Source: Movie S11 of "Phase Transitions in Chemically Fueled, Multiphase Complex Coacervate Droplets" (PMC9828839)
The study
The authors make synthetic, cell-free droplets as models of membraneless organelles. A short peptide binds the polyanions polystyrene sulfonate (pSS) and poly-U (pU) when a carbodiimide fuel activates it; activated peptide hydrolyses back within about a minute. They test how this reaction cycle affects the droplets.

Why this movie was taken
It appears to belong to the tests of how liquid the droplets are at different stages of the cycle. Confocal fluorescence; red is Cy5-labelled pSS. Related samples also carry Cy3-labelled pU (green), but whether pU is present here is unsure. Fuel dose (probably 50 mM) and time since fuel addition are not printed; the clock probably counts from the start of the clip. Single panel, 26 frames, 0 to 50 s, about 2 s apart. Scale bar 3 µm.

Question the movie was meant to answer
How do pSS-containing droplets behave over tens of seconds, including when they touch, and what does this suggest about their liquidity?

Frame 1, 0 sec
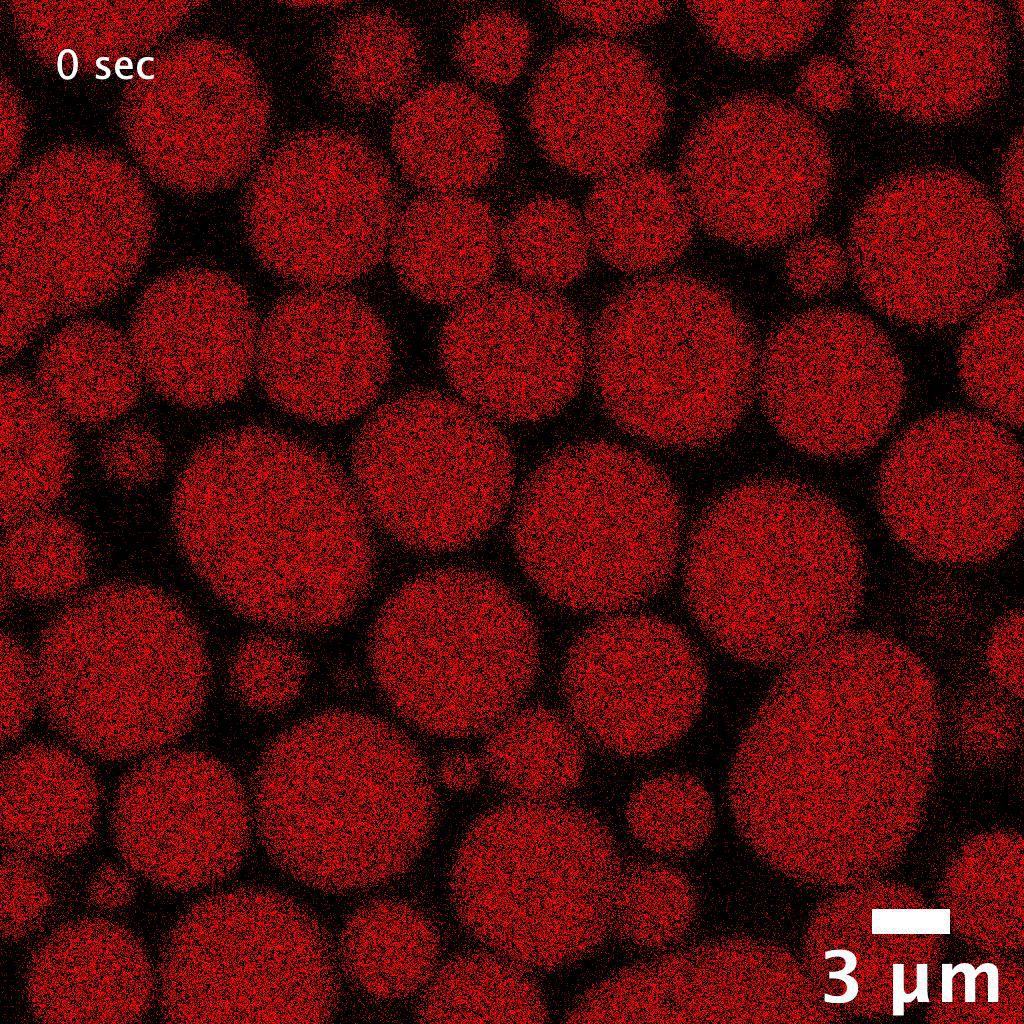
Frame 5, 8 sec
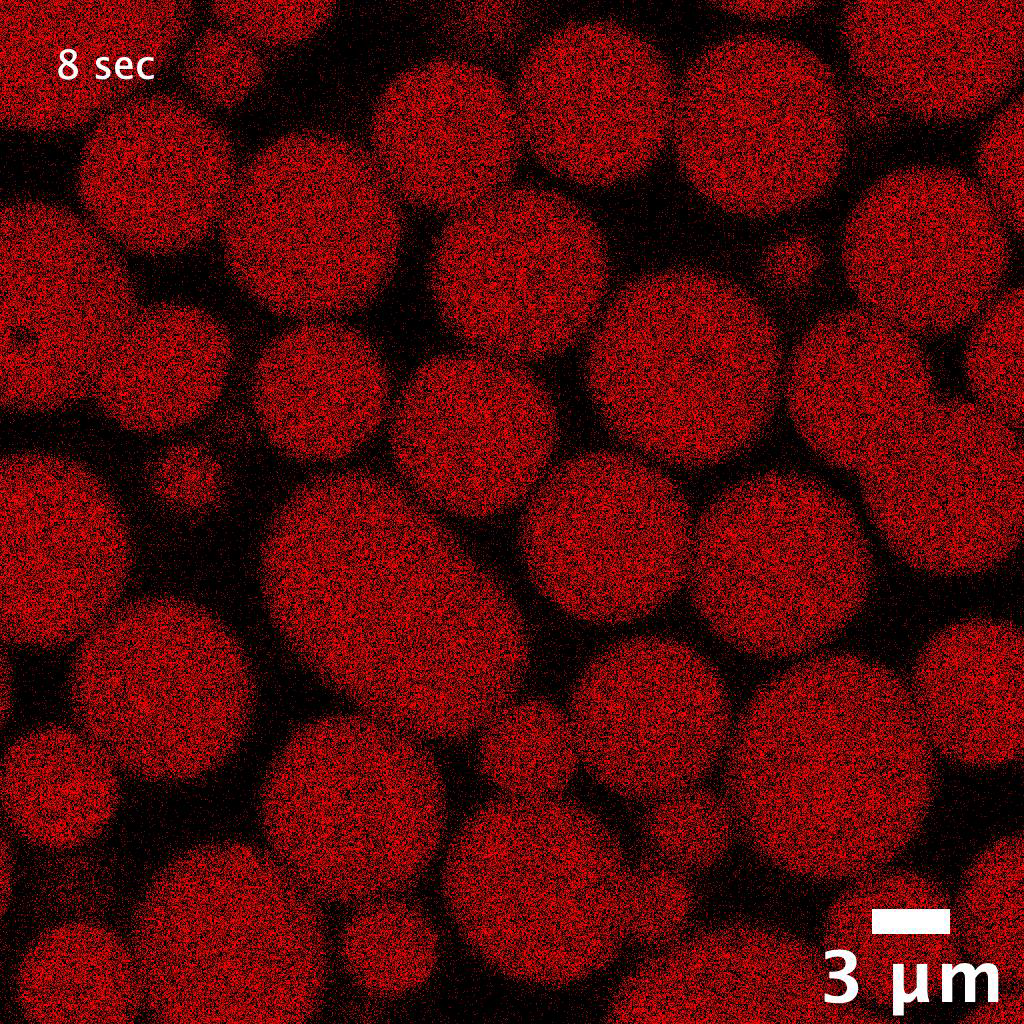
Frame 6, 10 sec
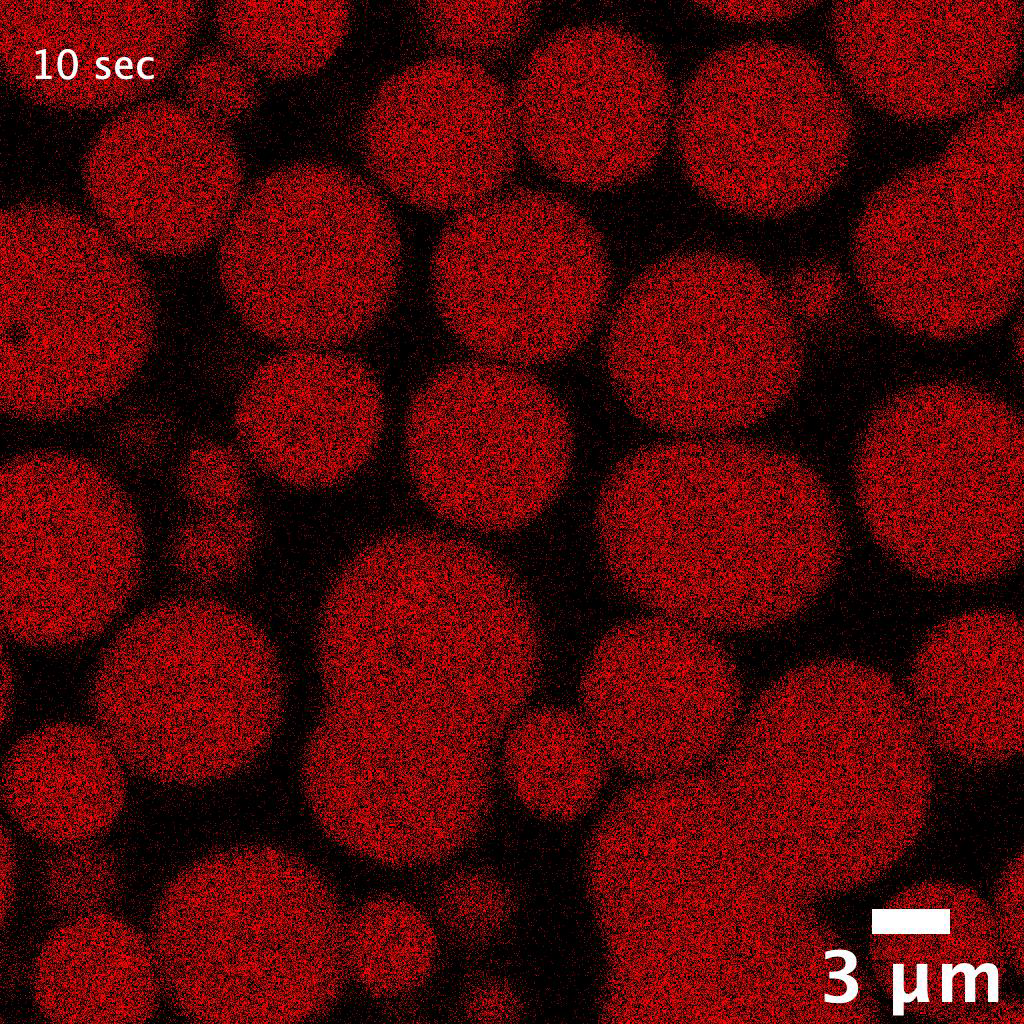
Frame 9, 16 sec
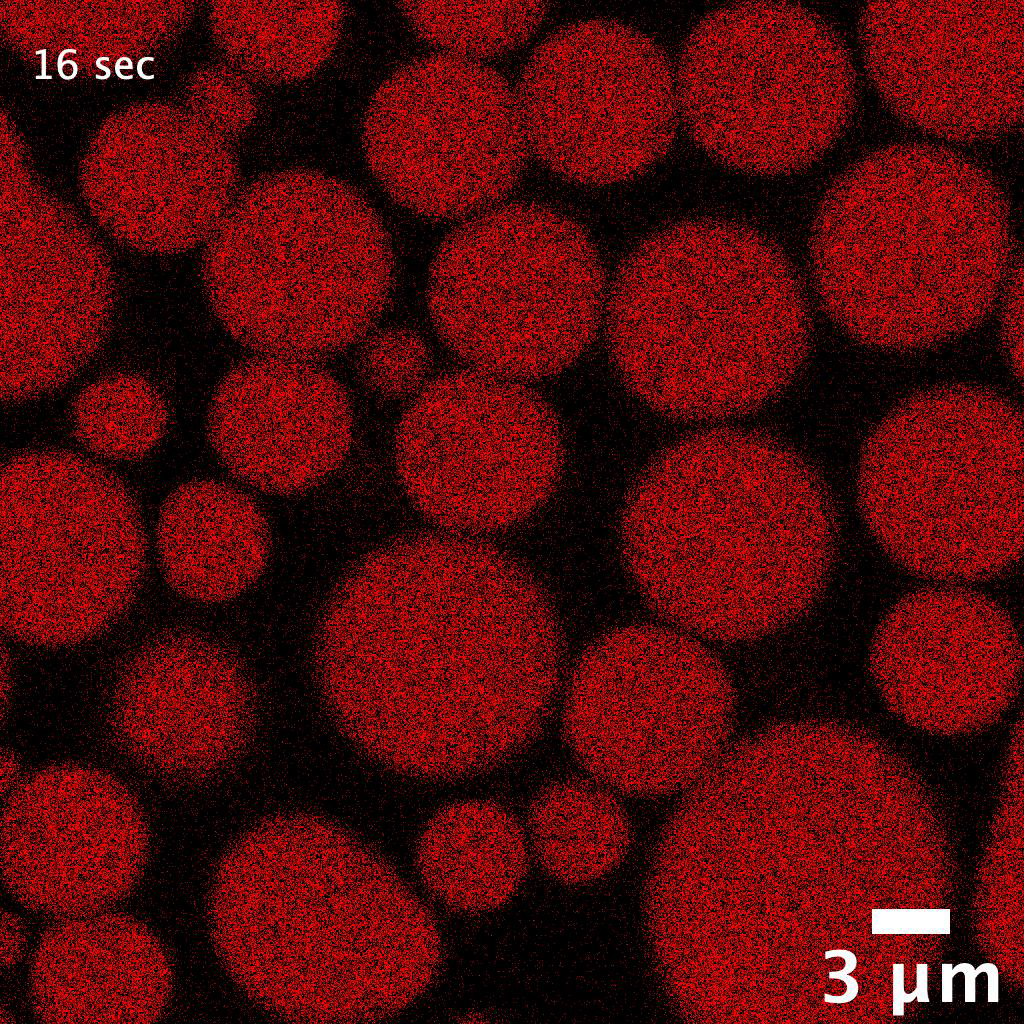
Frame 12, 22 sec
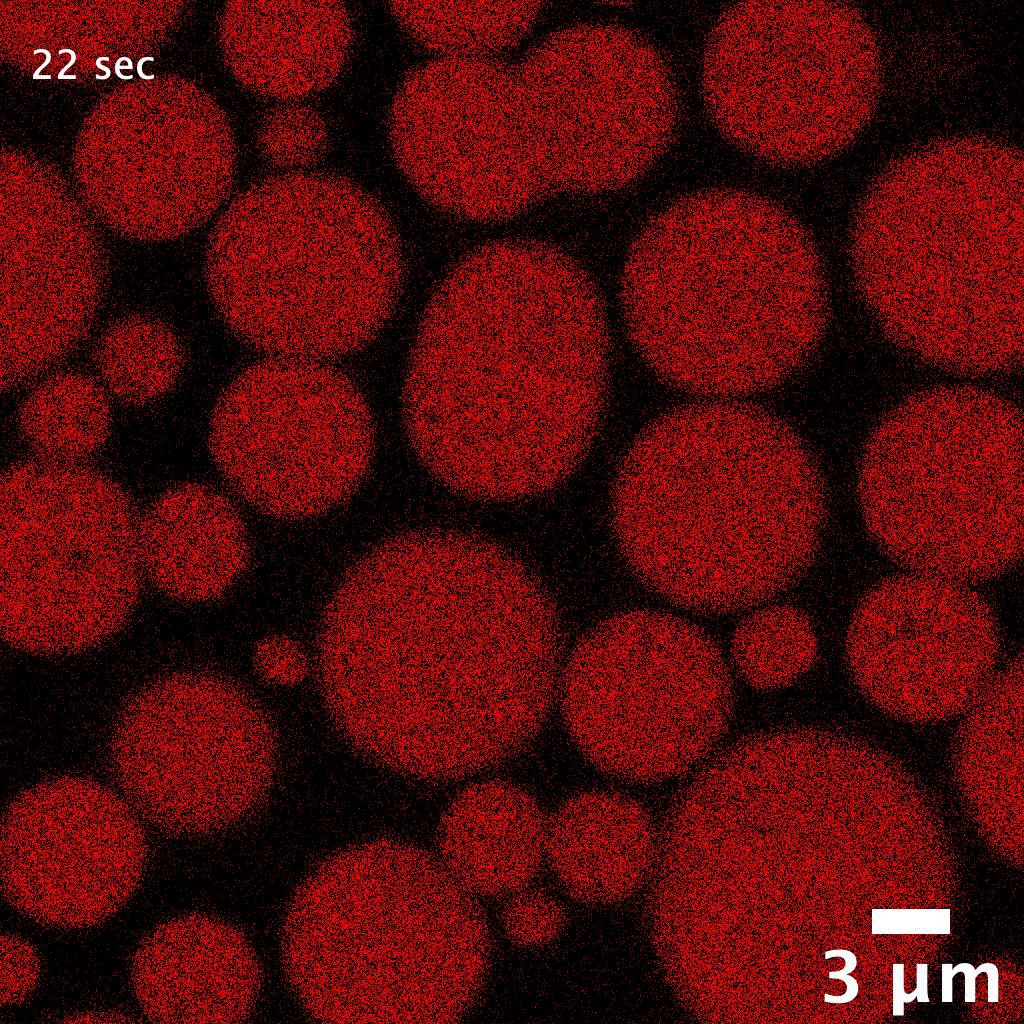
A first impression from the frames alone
One droplet pair refuses to fuse for most of the clip although each member appears to fuse with other partners. The frames show these two droplets as close neighbours in almost every frame, and apparently pressed together from about 10 s to 44 s. In that time the upper one takes in a small bump (18-20 s) and then coalesces with a newly met neighbour by 46 s. The lower one widens abruptly around 20-22 s and again at 38-40 s, probably by out-of-plane fusions. The enlarged upper droplet still sits unmerged beside the lower one at 48-50 s. Both interiors can therefore flow and both surfaces can fuse, so the delay seems specific to this contact. Inference: a persistent water film, local charge or inactivated peptide at the interface, or a height offset that prevents true contact. In a fuel-driven droplet, an interface whose charge depends on peptide turnover could make fusion a rare stochastic event, which a simple liquid picture does not predict.

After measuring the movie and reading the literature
Touching droplets can wait long before fusing
One pair of liquid droplets sits side by side for a whole 50-second clip without merging although each seems to merge with others, but this movie's own fusion rate makes such a wait only mildly unusual, and a pair in another movie waited about 200 seconds and then fused.

What cannot be tested comes first. This clip has one focal plane, one colour and one condition. Why the two droplets do not fuse cannot be measured here; no z-stack, dye in the surrounding liquid, or change of charge, salt or fuel exists for it.

What is seen: one pair remains side by side in 26 of 26 frames. It is the longest of 106 tracked contacts, twice the next interior one. The upper droplet takes in a bump and visibly merges with another neighbour at 46 s. The lower one widens abruptly twice, by about 11%, while its neighbours do not. Hidden fusions are the likely reason, but no partner is seen.

'Pressed together' is not supported. There is no flat facet. A dark line lasts in 23 of 23 frames measured and fits a gap of roughly 0.1-0.3 µm, though noise biases that estimate towards a gap. A thin film and a small height difference remain indistinguishable.

Is this contact special? The evidence does not require it. With 8-11 fusions in 248-400 contact-seconds, a contact has a 0.23-0.30 chance of lasting 44 s. Leaving this pair out lowers that to 0.18-0.25, and the second segmentation gives about 0.12 (my arithmetic). One such survivor among 40-47 pairs is only mildly unusual. Against a simple constant rate, 6 of 10 fusions occurred in the first contact frame. Contacts may therefore differ, some fusing at once and some lasting; ages at the first frame are unknown.

Does it repeat? In 2 of 5 movies opened. In other7, one pair stayed in contact for about 200 s, the smaller droplet grew, and the pair then merged. In other8, one pair lasted about 100 s by one segmentation before merging, but the second segmentation did not reproduce that length. The other three movies are weak or not testable.

The paper uses rapid rounding after fusion to argue for liquidity, and Figure 4c shows one merger beside touching, unmerged neighbours. I found no discussion of waiting times in the text or supplement. The nearest paper opened, PMC9400878, covers fusion frequency and rounding in related fuelled droplets; a description of waits is all that is left as new.

Verdict: the long contact is real. That it is specific to this pair is not supported. Slow fusion across a residual gap is the best reading; its cause is untested.

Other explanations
1. Height offset keeps the surfaces apart: about 35% as a contributor. For: one focal plane and a residual dark line. Against: both large, in focus, in-plane gap near zero in 26-frame tracking. Needs a z-stack; not run.
2. Electrostatic or peptide-turnover barrier: about 20% as a contributor, about 5% as something specific to this pair. For: PMC11053090 says higher zeta potential could stabilise condensates against fusion. Against: not tested here; the fusion rate leaves little that needs a pair-specific cause.
3. Contact heterogeneity: some contacts fuse at once and others are long-lived: about 35%, overlapping with 1 and 2. For: 6 of 10 fusions in the first contact frame. Against: few events, unknown contact ages.
4. pU or PVA skin: about 10%. No green channel in this clip.
5. Gel-like droplets: under 5%. The 46 s merger is nearly round by 48-50 s.
6. Tracking, splice or display artefact: under 2%. Seen by eye in all frames.

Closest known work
Nearest opened: PMC9400878 (passages). Same: same laboratory, fuel-driven coacervates growing by fusion, fusion frequency scaling with fuel early in the cycle, slower rounding at high fuel. Different: no contact-to-fusion waiting times in the passages read. What is left as new is only a description: 1 long contact here and 1 well-checked contact in other7, with a rough waiting time.
PMC11053090 (passages opened): surface charge could stabilise condensates against fusion; non-fuelled, no pair contacts in the passages read.
Not opened, search openings only: PMC11788481 (simulated kinetic arrest of multi-droplet condensates), PMC11140758 (coalescence times of bubbles and emulsion droplets), PMC11243323 (long coalescence times of interfacial liquids), PMC8217494 and PMC7560875 (active coacervates).
Five searches of titles and abstracts cannot show absence.

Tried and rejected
Focus drift as the cause of the lower droplet's jumps: rejected. Flat facets: none. A pair-specific block: not needed by the rate (0.12-0.30 chance of lasting 44 s, checks, part my arithmetic). Constant-rate waiting: doubtful, 6 of 10 fusions came in the first contact frame. other8 counts depend on settings: 7 contacts of 40 s or more in a check, none of 44 s or more in a check (longest 43.2 s), where 3 fusions in 341 s give 114 s. other7 mean wait of 314 s rests on 2 fusions and 9 s frames. These two values are not used as rates. Not run, because the clip cannot supply them: z-stack, dilute-phase dye, charge, salt and fuel variation.

